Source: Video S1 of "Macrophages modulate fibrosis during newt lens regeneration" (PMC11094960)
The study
The authors make a transgenic reporter line of the Iberian ribbed newt, Pleurodeles waltl, intended to label macrophages, and use it with gene expression profiling and macrophage depletion to ask what these cells do after the lens is removed from the eye.

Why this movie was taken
It is part of the basic description of the new line, in an animal with no lens removal or drug treatment described. It is a single-panel fluorescence time-lapse, dorsal view, of a living second-generation (F2) embryo positive for tgTol2(Dre.mpeg1:eGFP). Green is eGFP driven by a zebrafish mpeg1 (macrophage expressed gene 1) promoter fragment, used in other species to label macrophages; microglia are the brain's macrophages. The fourth ventricle, a fluid-filled brain space, is mentioned in the caption but not marked in the frame. Live imaging used a Zeiss inverted or Leica stereo fluorescence microscope; which one is not stated for this movie. No clock or scale bar is visible in the frames supplied; frame interval and duration are not given. Many frames are repeats.

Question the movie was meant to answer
Where are eGFP-positive cells in the living embryo, what shapes do they have, and do they move?

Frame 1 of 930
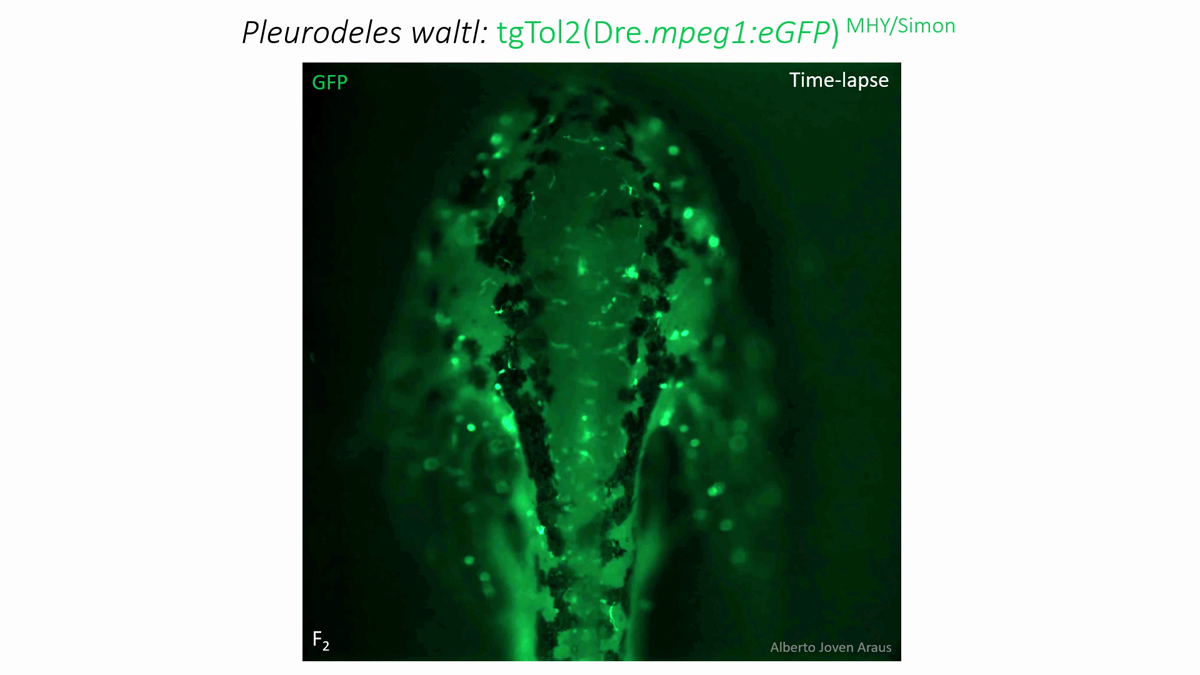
The mpeg1 promoter fragment is active in many scattered single cells across the head of this newt embryo, the pattern expected of an early macrophage population already spread through the tissues. In other vertebrates, such cells arise from early blood-forming tissue, enter the head and brain, clear dying cells, and some settle as microglia. eGFP made from the promoter fills the cell body and processes, so it reports shape as well as position, though the label alone does not prove macrophage identity.

Two forms are present. Over the brain, between the two bands of pigment cells, positive cells are mostly thin, bent or short-branched, many lying crosswise to the midline. They could be young microglia, but a dorsal widefield view cannot separate cells in brain tissue from those in the overlying skin, meninges or fourth ventricle. At the sides of the head and towards the gill region, many are compact and rounded, perhaps less spread or carried in blood or loose tissue, although defocus also rounds their outlines.

Melanophores, probably, form the dark bands and hide any cells beneath them. The smooth glow along the flanks may be autofluorescence or deeper signal. No injury is evident, so the movie will test whether these cells move at baseline; one frame cannot.

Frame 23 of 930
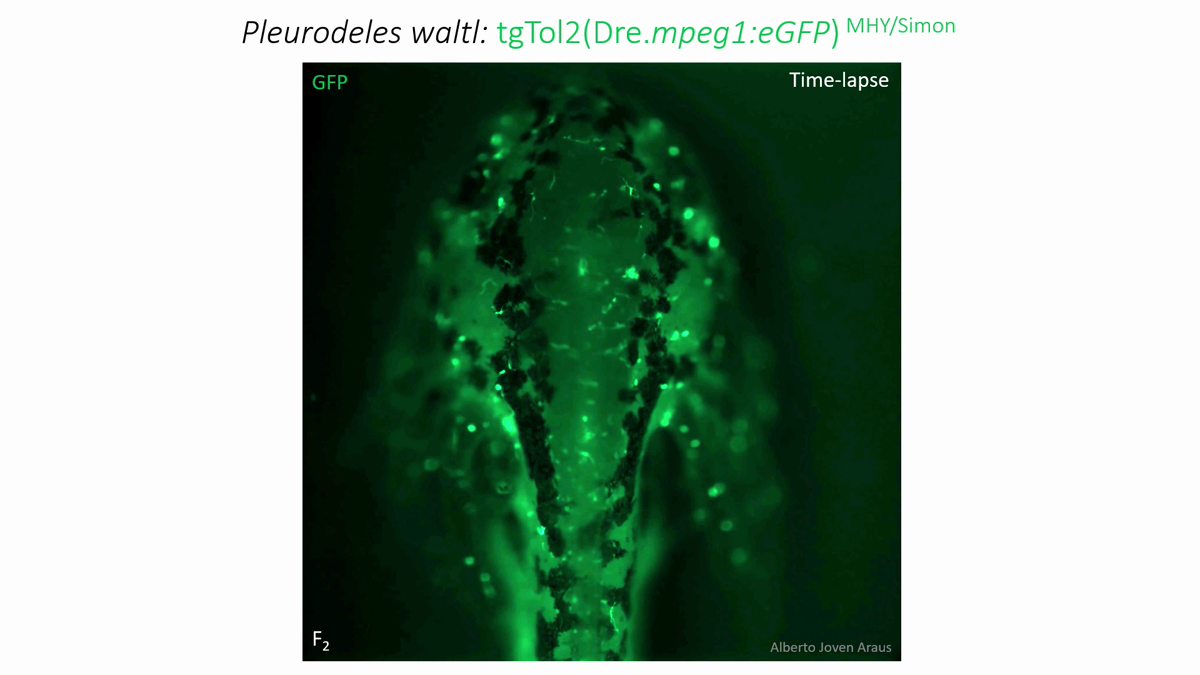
One mpeg1:eGFP cell is beginning to leave its place over the brain, while the rest of the population stays put. It starts as a dim, stretched profile lying crosswise at the midline end of a thin crosswise neighbour. Over this stretch it tilts, and its free end shifts tailward by a little less than one body length, while the neighbour's end stays where it was. A macrophage letting go of a cell or surface beside it would look like this, as would one of two overlapping cells starting to slide away. The step is small, but every other crosswise cell and the pigment bands hold still, so it is not a shift of the embryo.

The compact cells beside the head and near the gills keep their sites, so they are more likely lodged in tissue or held against a vessel wall than carried in blood. Two ring-like profiles at the base of a gill change texture one after the other, nearer the head first, as though a particle in the water were drifting tailward across them. That is not a change in those cells.

Tissue macrophages crawl over minutes in other animals, but with no time base the pace here cannot be given.

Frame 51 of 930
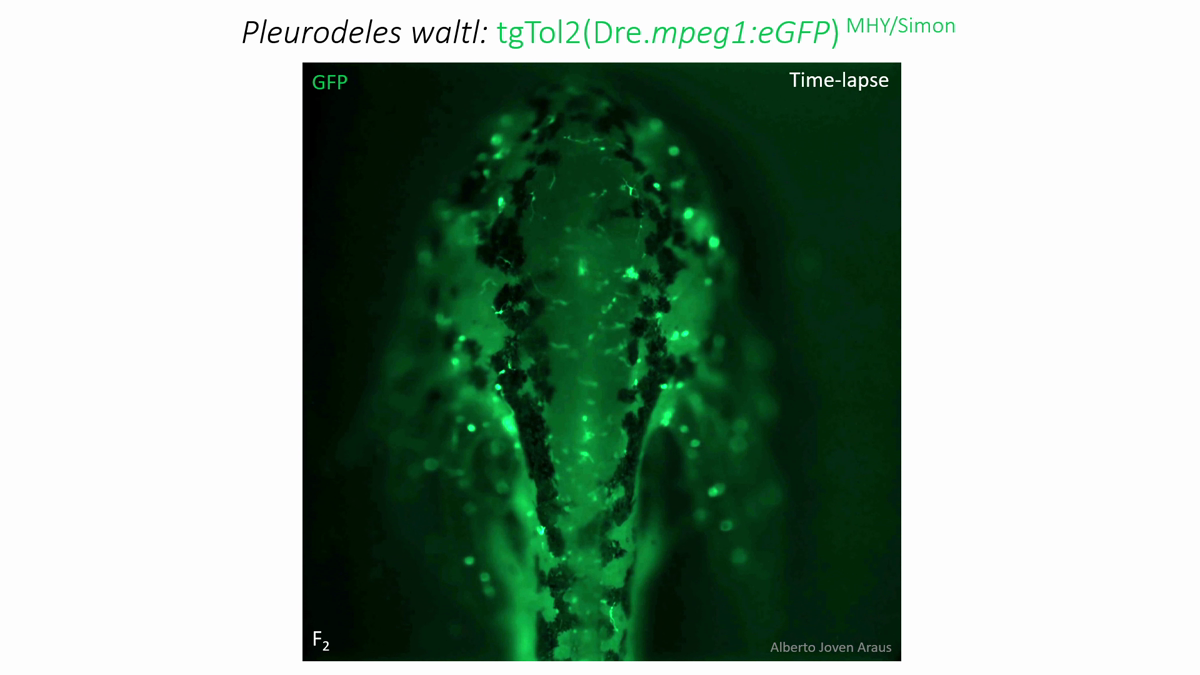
The stretched mpeg1:eGFP cell has now come away from its crosswise neighbour and is travelling tailward over the brain. A gap opens between the two around the start of this stretch. The leaving cell trails a short tail towards the neighbour, then draws it in, becoming brighter and more compact as it covers about one and a half body lengths. The brightening fits eGFP gathering into a rounder cell body, although a small rise towards focus would do the same. A change from stretched to compact as a cell sets off is typical of macrophages switching to amoeboid movement in other tissues, but passive release into fluid is also possible.

The neighbour's midline end stays behind as a small knob, so two separate profiles are present where one long profile was seen before. Whether they were touching, overlapping or joined cannot be resolved.

The other crosswise cells keep their bends and the compact cells by the head and gills keep their sites. The gill-base rings are plain again now that the drifting particle has passed, so the gill cells gain further support as tissue-lodged cells.

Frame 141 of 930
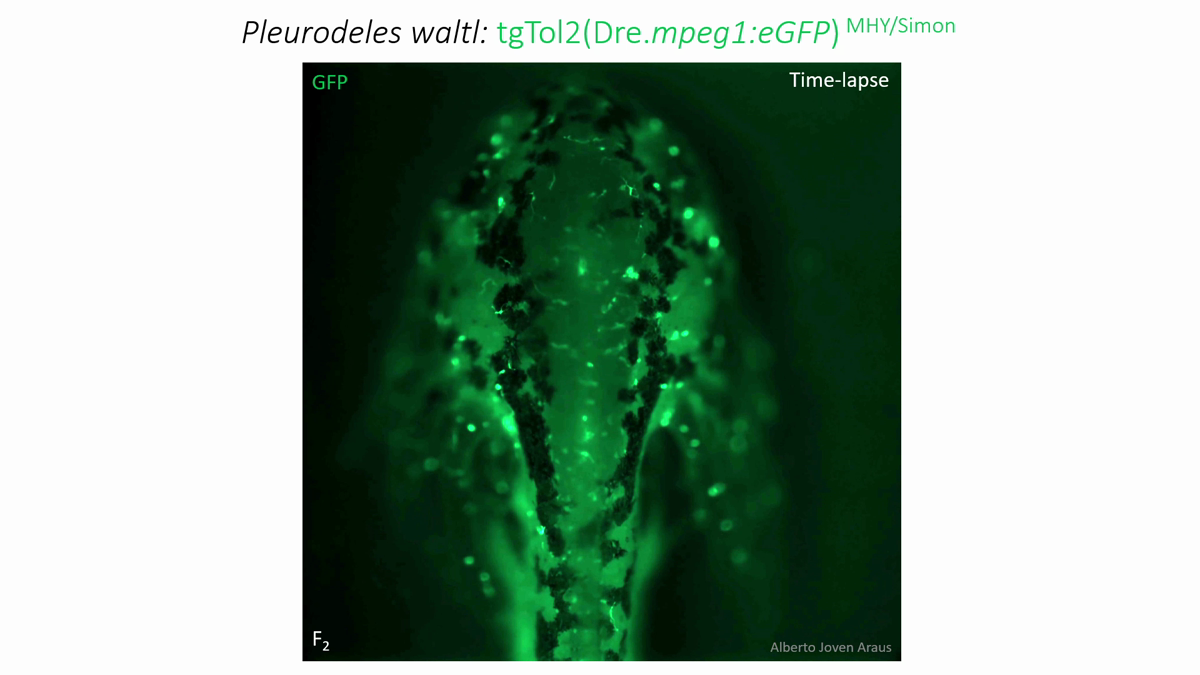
The compact mpeg1:eGFP cell that left the crosswise row keeps travelling tailward over the hindbrain, covering nearly five of its own body lengths. It glides at an almost constant pace, about one body length every twenty frames, along a nearly straight line close to the midline. Its neighbours and the pigment bands keep their places, so it moves relative to the tissue.

It stays small, with a slightly oblong outline and no long leading process. That form fits amoeboid crawling, probably along the brain surface or the thin roof or wall of the fourth ventricle. A cell carried slowly in ventricular fluid would also hold such an even pace, and this view does not resolve depth.

The neighbour it left behind also changes. The midline end of that crosswise cell swings tailward by about one body length over roughly twenty frames, while the rest of the cell stays anchored. This is process movement by a cell that is not migrating, so the thin cells are resident but not inert. The other thin cells and the compact gill-region cells show no clear change.

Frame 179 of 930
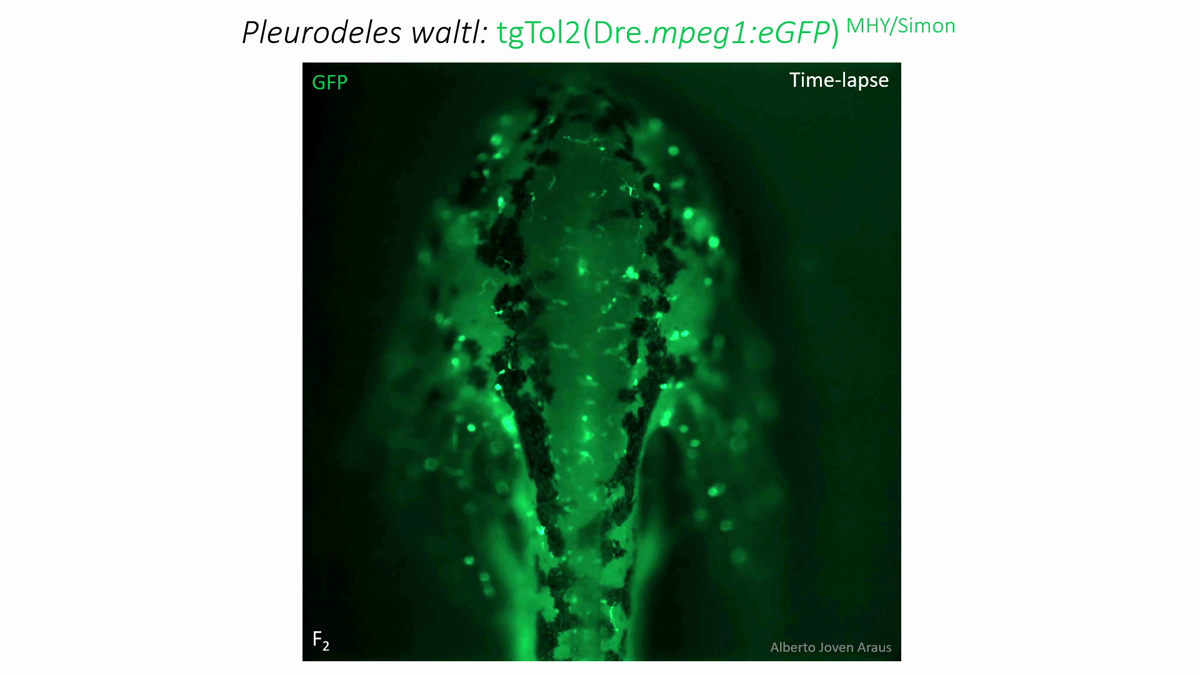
The rounded mpeg1:eGFP cell over the hindbrain keeps travelling tailward along the midline, advancing about two more body lengths at the same pace. It has closed the gap to a fainter, crosswise positive cell just ahead, and the two now overlap in this view. Whether they touch is uncertain, since they could be at different depths.

The cell neither slows nor changes course as it reaches the fainter one. Such an even, persistent track fits guided crawling along a surface on or near the fourth ventricle, but equally fits slow carriage in the fluid. In other vertebrates, macrophages follow cues from dying cells or tissue-derived chemokines, but no target is identifiable here.

The brighter midline cells further back, the thin crosswise cells and the compact gill-region cells show no clear displacement. Motility at baseline is therefore uneven: one cell relocates while most remain resident on this timescale.

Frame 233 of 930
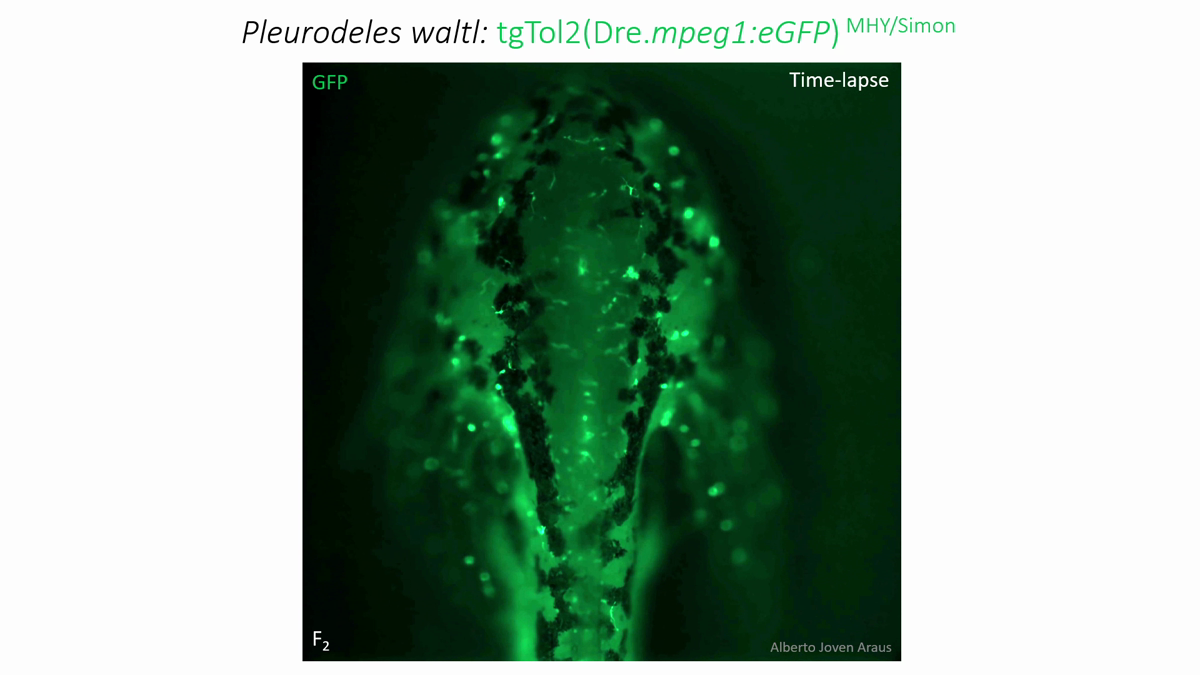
The travelling mpeg1:eGFP cell passes straight across its fainter neighbour and carries on. The two profiles lie on top of each other, then the compact, bright cell emerges on the tailward side, nearly three body lengths further along than before, and nears the next small crosswise cell. The neighbour keeps its place and its long, crosswise outline throughout. Because the two differ in shape and brightness both before and after, the mobile cell can be told from the resident with fair confidence.

The pace and line of travel hardly change during the crossing. That argues against adhesion, engulfment or fusion, and suggests the two lie at slightly different depths. A crawling macrophage could pass over a resident cell in this way, but would often slow or probe on contact in other tissues. A cell suspended in ventricular fluid above the tissue would show no response at all, so drift remains a serious alternative.

The bright cells further back, the other crosswise cells and the gill-region cells hold their places.

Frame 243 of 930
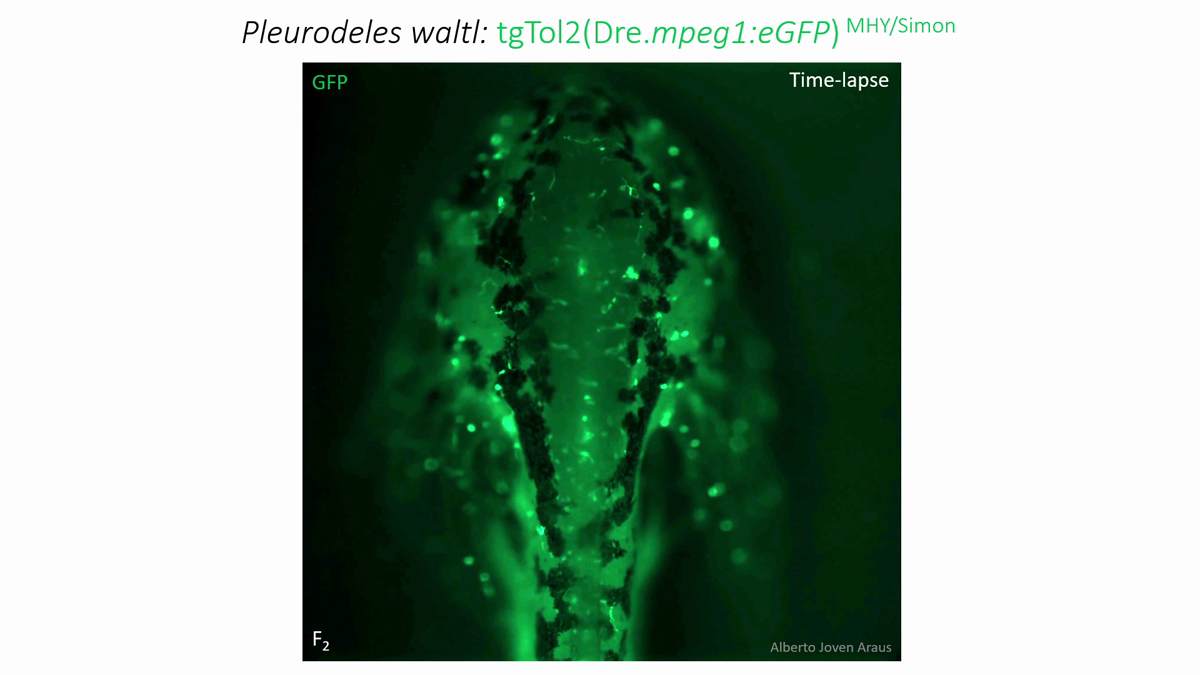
The travelling mpeg1:eGFP cell goes on gliding tailward over the hindbrain, without a pause. In this short stretch it advances about half a body length, the same pace as before, and its trailing outline now begins to overlap the next small crosswise cell on the midline. That cell stays where it was, so a second crossing is starting soon after the first.

Moving on at once after meeting a neighbour suggests the first encounter was not a target or a stopping cue. It still cannot be said whether the traveller is crawling over these cells or carried past them in fourth-ventricle fluid. The thin crosswise cells keep their bends, and the compact gill-region cells hold their positions relative to the pigment bands, so travel remains confined to one cell.

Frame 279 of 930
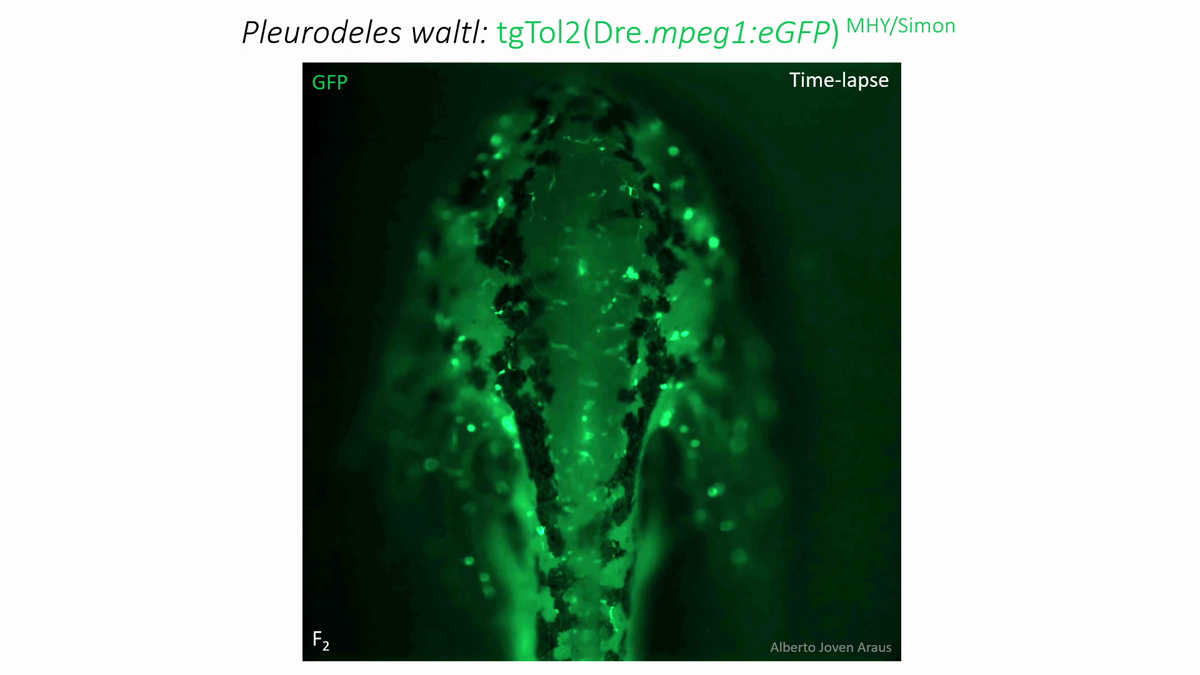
The travelling mpeg1:eGFP cell crosses a second resident cell on the hindbrain midline and emerges beyond it. It advances about one and a half body lengths. Partway through, its signal lies exactly over the small crosswise cell, and by the end the resident stands alone again with the traveller just tailward of it, in the gap before a bright, round cell. The traveller looks dimmer and more spread here than earlier. It may be flattening, or sinking slightly out of focus.

Its pace is falling a little as it nears the group of bright midline cells. Slowing near other cells would suit a crawling macrophage that meets cues or a rougher surface, but fluid moving more slowly in this part of the ventricle would act similarly.

The resident is left unmoved and unchanged in outline, like the first one crossed. The thin crosswise cells elsewhere keep their bends and the rounded gill-region cells hold station, which again suggests they are lodged in tissue.

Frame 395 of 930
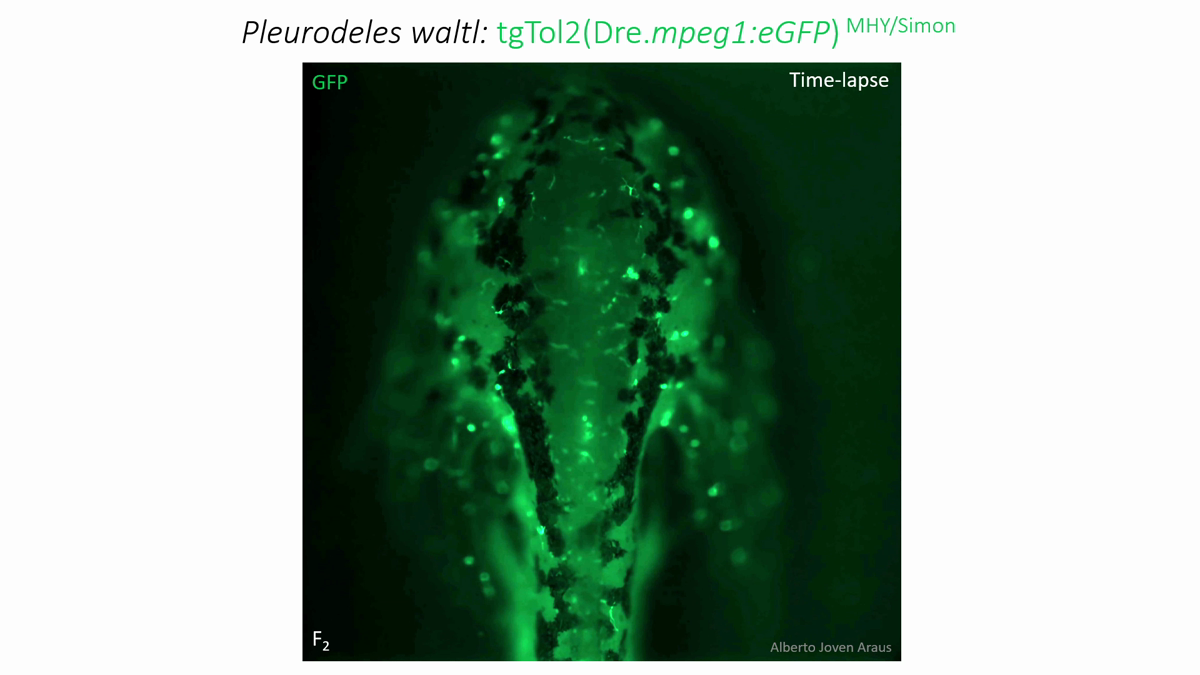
The travelling mpeg1:eGFP cell joins the group of bright cells on the hindbrain midline and slows down. It moves about three more body lengths. It first overlaps the front, round cell of the group, then slides along one side of it, and by the end sits in the gap between that cell and the larger bright cell behind. Its pace falls smoothly to roughly a third of what it was.

The small sideways shift around the round cell is its first clear departure from a straight path. That could be a crawling macrophage stepping round an obstacle, and would favour both cells lying at a similar depth. The gradual loss of speed, rather than an abrupt stop, would also fit drift into a slack part of the fluid, so neither is settled. The resident cells keep their positions, so the tighter cluster is made by one arrival and not by the group closing up.

The thin crosswise cells show little change, and the gill-region cells, including the ring-like ones, remain in place.

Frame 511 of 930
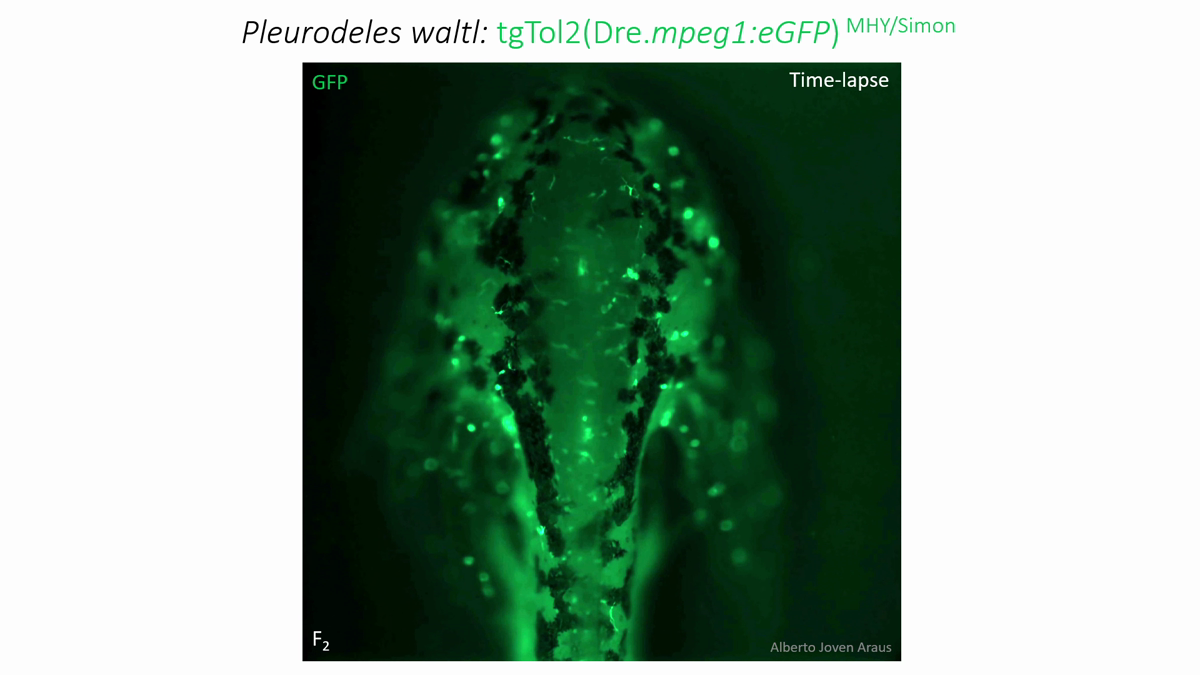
The travelling mpeg1:eGFP cell comes to rest within the bright midline cluster over the hindbrain. It creeps tailward by less than one more body length, ever more slowly, until it lies against the front of the larger, bright cell and stops. The resident cells of the cluster do not move, so the change in spacing is all due to this one arrival.

A macrophage that settles beside other macrophages may be responding to a shared site, such as debris or a chemokine source, but none is visible. A drifting cell that reaches still fluid or a surface would settle in the same way. Contact cannot be proved, because the signals merge in this view.

The thin crosswise cells elsewhere over the brain keep their positions and overall bends, and the rounded gill-region cells hold station. A bright, lobed cell at the edge of the pigment band, further headward, holds its site while its headward lobe slowly narrows. Residents here therefore do remodel, on a slower scale than the traveller moves.

